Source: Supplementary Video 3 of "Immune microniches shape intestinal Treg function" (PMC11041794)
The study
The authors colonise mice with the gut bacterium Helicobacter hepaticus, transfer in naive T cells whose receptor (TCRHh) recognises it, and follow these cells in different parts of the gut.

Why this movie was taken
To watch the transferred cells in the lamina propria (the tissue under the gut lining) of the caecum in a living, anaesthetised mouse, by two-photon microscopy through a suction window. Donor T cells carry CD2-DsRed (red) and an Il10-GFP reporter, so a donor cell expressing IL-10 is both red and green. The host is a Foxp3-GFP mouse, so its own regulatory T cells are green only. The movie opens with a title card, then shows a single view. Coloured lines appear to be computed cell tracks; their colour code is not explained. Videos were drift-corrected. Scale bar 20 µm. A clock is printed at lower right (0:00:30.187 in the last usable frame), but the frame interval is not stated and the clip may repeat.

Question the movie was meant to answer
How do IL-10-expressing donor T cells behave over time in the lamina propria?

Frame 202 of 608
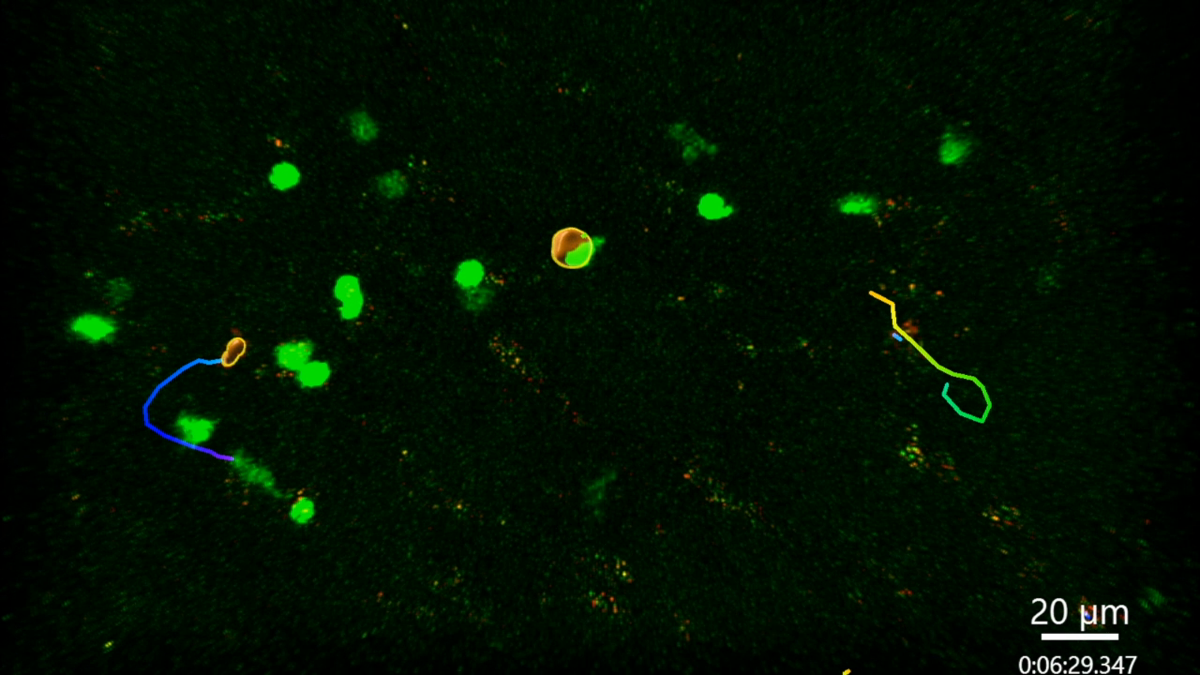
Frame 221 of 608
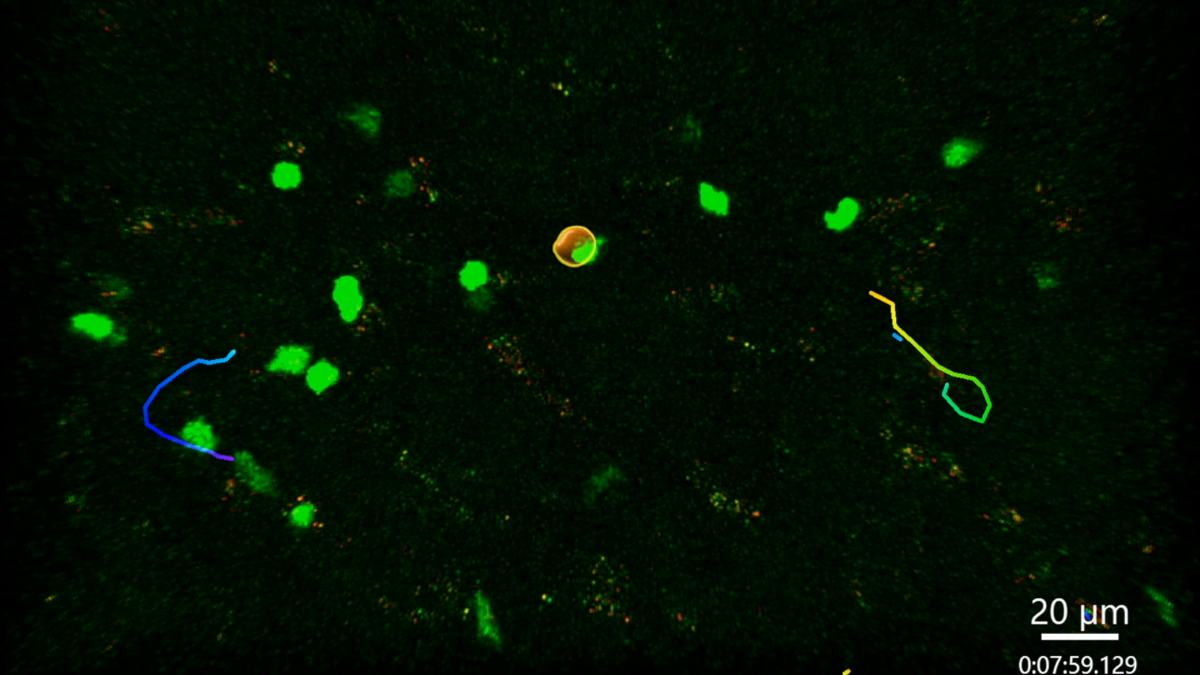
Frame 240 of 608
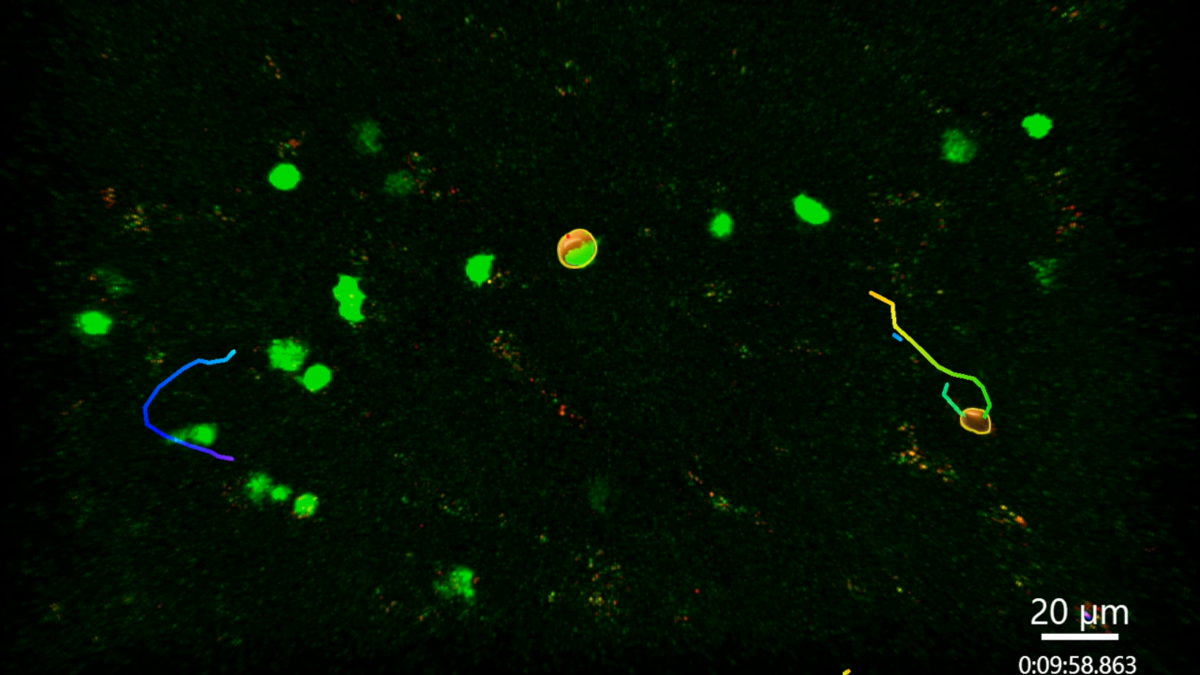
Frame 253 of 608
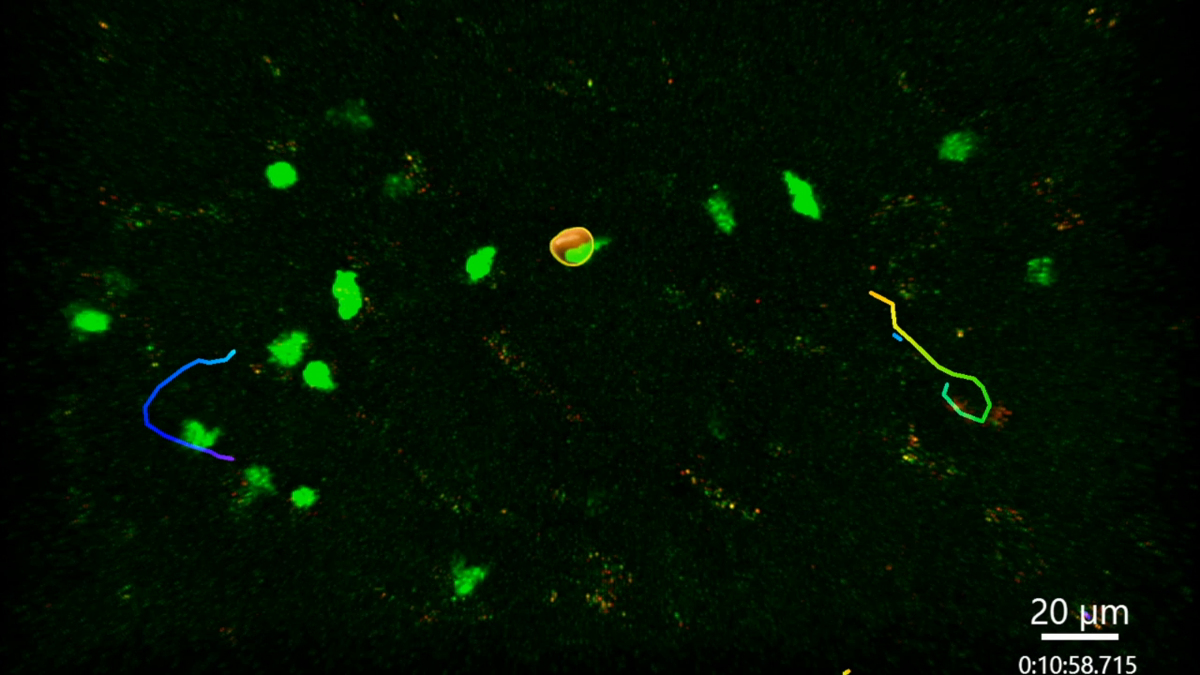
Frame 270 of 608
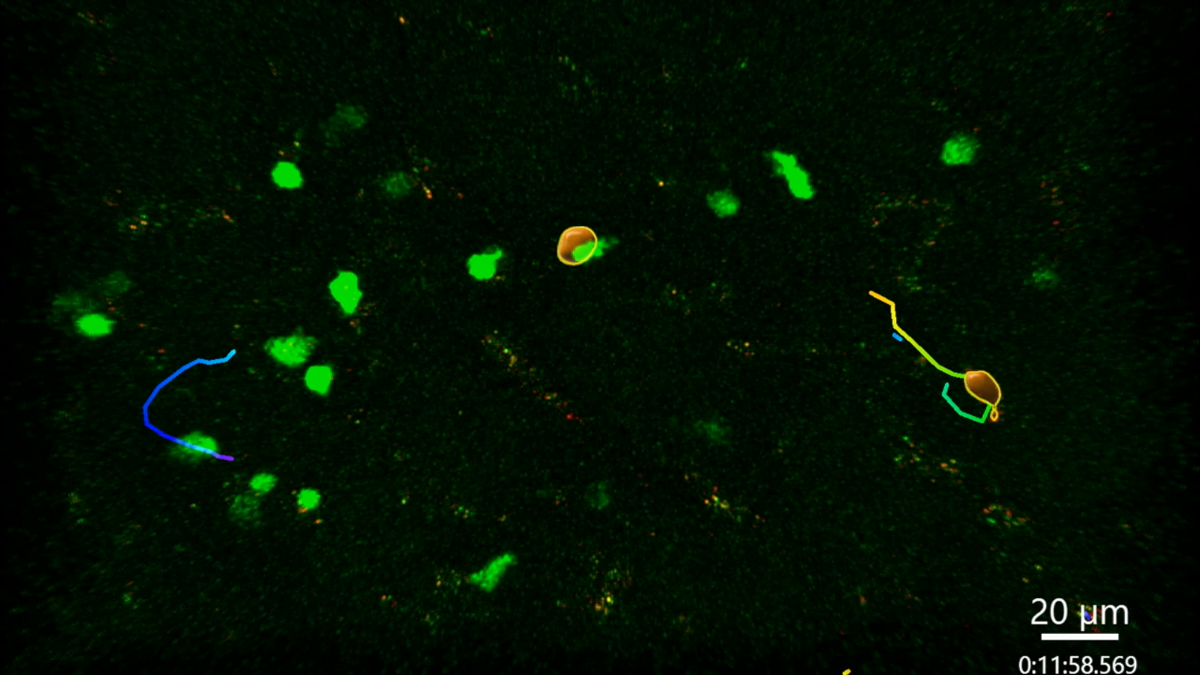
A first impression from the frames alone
The GFP partner leaves as a long, dimming and then beaded strand. Seen: the GFP goes from a compact bright body over the donor to a thin process (253-270), a strand about 15 µm long with one end on the donor (303-323), separated pieces or beads (337-343), then one ragged, dimmer body (349-353). Inference: the rear of a crawling cell may have stayed attached while its front advanced, as if the contact were adhesive. Alternatives are passage through a narrow gap, a process tilting out of the imaged depth, or a fragment shed or pulled from a cell. The loss of brightness and compactness is not explained by simple departure.

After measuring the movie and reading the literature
Green cell stretches as it leaves a donor
In one event in the living mouse caecum, a green-only cell (probably a host regulatory T cell) that had overlapped a nearly stationary donor T cell for about 14 minutes left as a thin strand, briefly looked two-lobed, and rounded up again, leaving the donor looking red.

Two limits come first. This is one event in one movie, and the cause cannot be tested: there is no depth stack, membrane, nuclear or tissue label, and the one attempt to detect a tether was weakly negative.

What is seen is real. The second half of the file replays the same 20 minutes without the orange surfaces. A bright green cell overlaps a nearly stationary red donor. It sends out a short process at about 7 minutes and withdraws it, then starts a lasting one at about 11 minutes. By 14.5 minutes there is a strand about 14-17 um long and 4 um wide, its near end at the donor's edge in six of six steps to 17 minutes. It reaches about 19 um, looks two-lobed near 18 minutes, and rounds up into one body 11-12 um long, some 8 um away.

The simplest reading is one intact cell crawling away. The near third holds 48-61% of the signal in five of five steps from 14.5 to 16.5 minutes, and 3-25% at the end, although the shift is uneven. The lobes rejoin and no remnant is visible. The cell's brightness falls, partly because a saturated compact body spreads out; yet displayed green ends about 20% lower, and a neighbour dims without stretching, so depth may contribute.

Adhesion to the donor is possible, but not needed. The donor is not visibly dragged, and the two movements are uncorrelated (r=0.08, eight differences). At least two other green cells, away from visible donors, elongate too. They show elongation only; none was followed through the whole sequence.

The donor's colour is a useful caution. Its green/red ratio was at least 0.89 in 14 of 23 early steps, but 0.39-0.48 in 12 of 12 after separation. Much of its yellow was therefore a neighbour, inferred to be a host Treg. The ratio was also low in some early steps, and weak GFP in the donor is not excluded. The authors describe 3D surfaces, so this one donor says nothing about their counts.

The paper cites the video for motility; the figures of this experiment that I opened, Fig. 1i,j and Extended Data Fig. 4j, do not show the event. Other movies offer no matching test. The nearest opened paper concerns T cell movement in confined lymph node. What remains new is one descriptive instance in the caecum, of modest interest.

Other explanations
1. Rear held by adhesion to the donor, about 15%. For: near end at the donor edge in 6 of 6 steps k=29-34, then released. Against: donor not visibly pulled; donor and near-end y changes uncorrelated (r=0.08, 8 differences). Weak: projection, fixed window, mask-limited gap. Not excluded.
2. Depth tilt or loss from the imaged slab as the main cause, about 10%; likely contributor to dimming. For: about 20% of displayed green not recovered; a nearby cell dims unstretched. Against: visible area does not shrink (51-65 um2 in 12 of 12 steps). Needs a 3D stack; cannot be run here.
3. Fragment shed or pulled off, or dying cell, about 3%. Against: lobes rejoin, no visible remnant. A remnant hidden under the donor's static track overlay or below detection is untested.
4. Donor expelling its own GFP, about 1%. Against: cell-sized green body without visible red.
5. Overlay or display artefact, under 1%. Seen without surfaces; track fragments do not reach the strand.

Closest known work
Nearest opened: PMC4755752 (passages): T cell motility in confined lymph node, LPA limiting adhesion and aiding passage through 3 um pores by ROCK-myosin II. Same: T cell movement in confinement with adhesion and release. Differs: lymph node and in vitro pores. Left as new: only one descriptive instance in caecum, beside a donor T cell.
PMC9462475 (passages): intravital Treg contacts in islet grafts, preferring APCs over effector T cells. Differs: tissue, no strand-like departure in the passages read.
PMC9715433 (opened by keyword only, no match): no test made.
PMC10431918 and PMC13694715 (search openings only, not opened): delayed rear detachment of leukocytes from vessel walls; leads only.

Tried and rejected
Shed beads: not supported, lobes rejoin. Bleaching: not supported, flat background and field sum. Overlay artefact: rejected by the replay. Tether by correlated motion: none found (r=0.08, 8 differences); cannot exclude one.
Against the overlap reading of donor colour: green/red was also low (0.44-0.81) in 8 of 23 steps before k=23, the left donor gave 0.26, 0.34 and once 0.72 in small regions (20-82 px), and the third donor (0.35-0.51 in 6 steps) may itself carry GFP. So a weak GFP signal in the central donor is not excluded.
Failed: fixed-position reference-cell brightness missed several cells and was not used; drift test on a still cell gave no usable object. Length before k=23 and green totals before separation are unreliable. Literature searches in checks gave no closer match than PMC4755752.

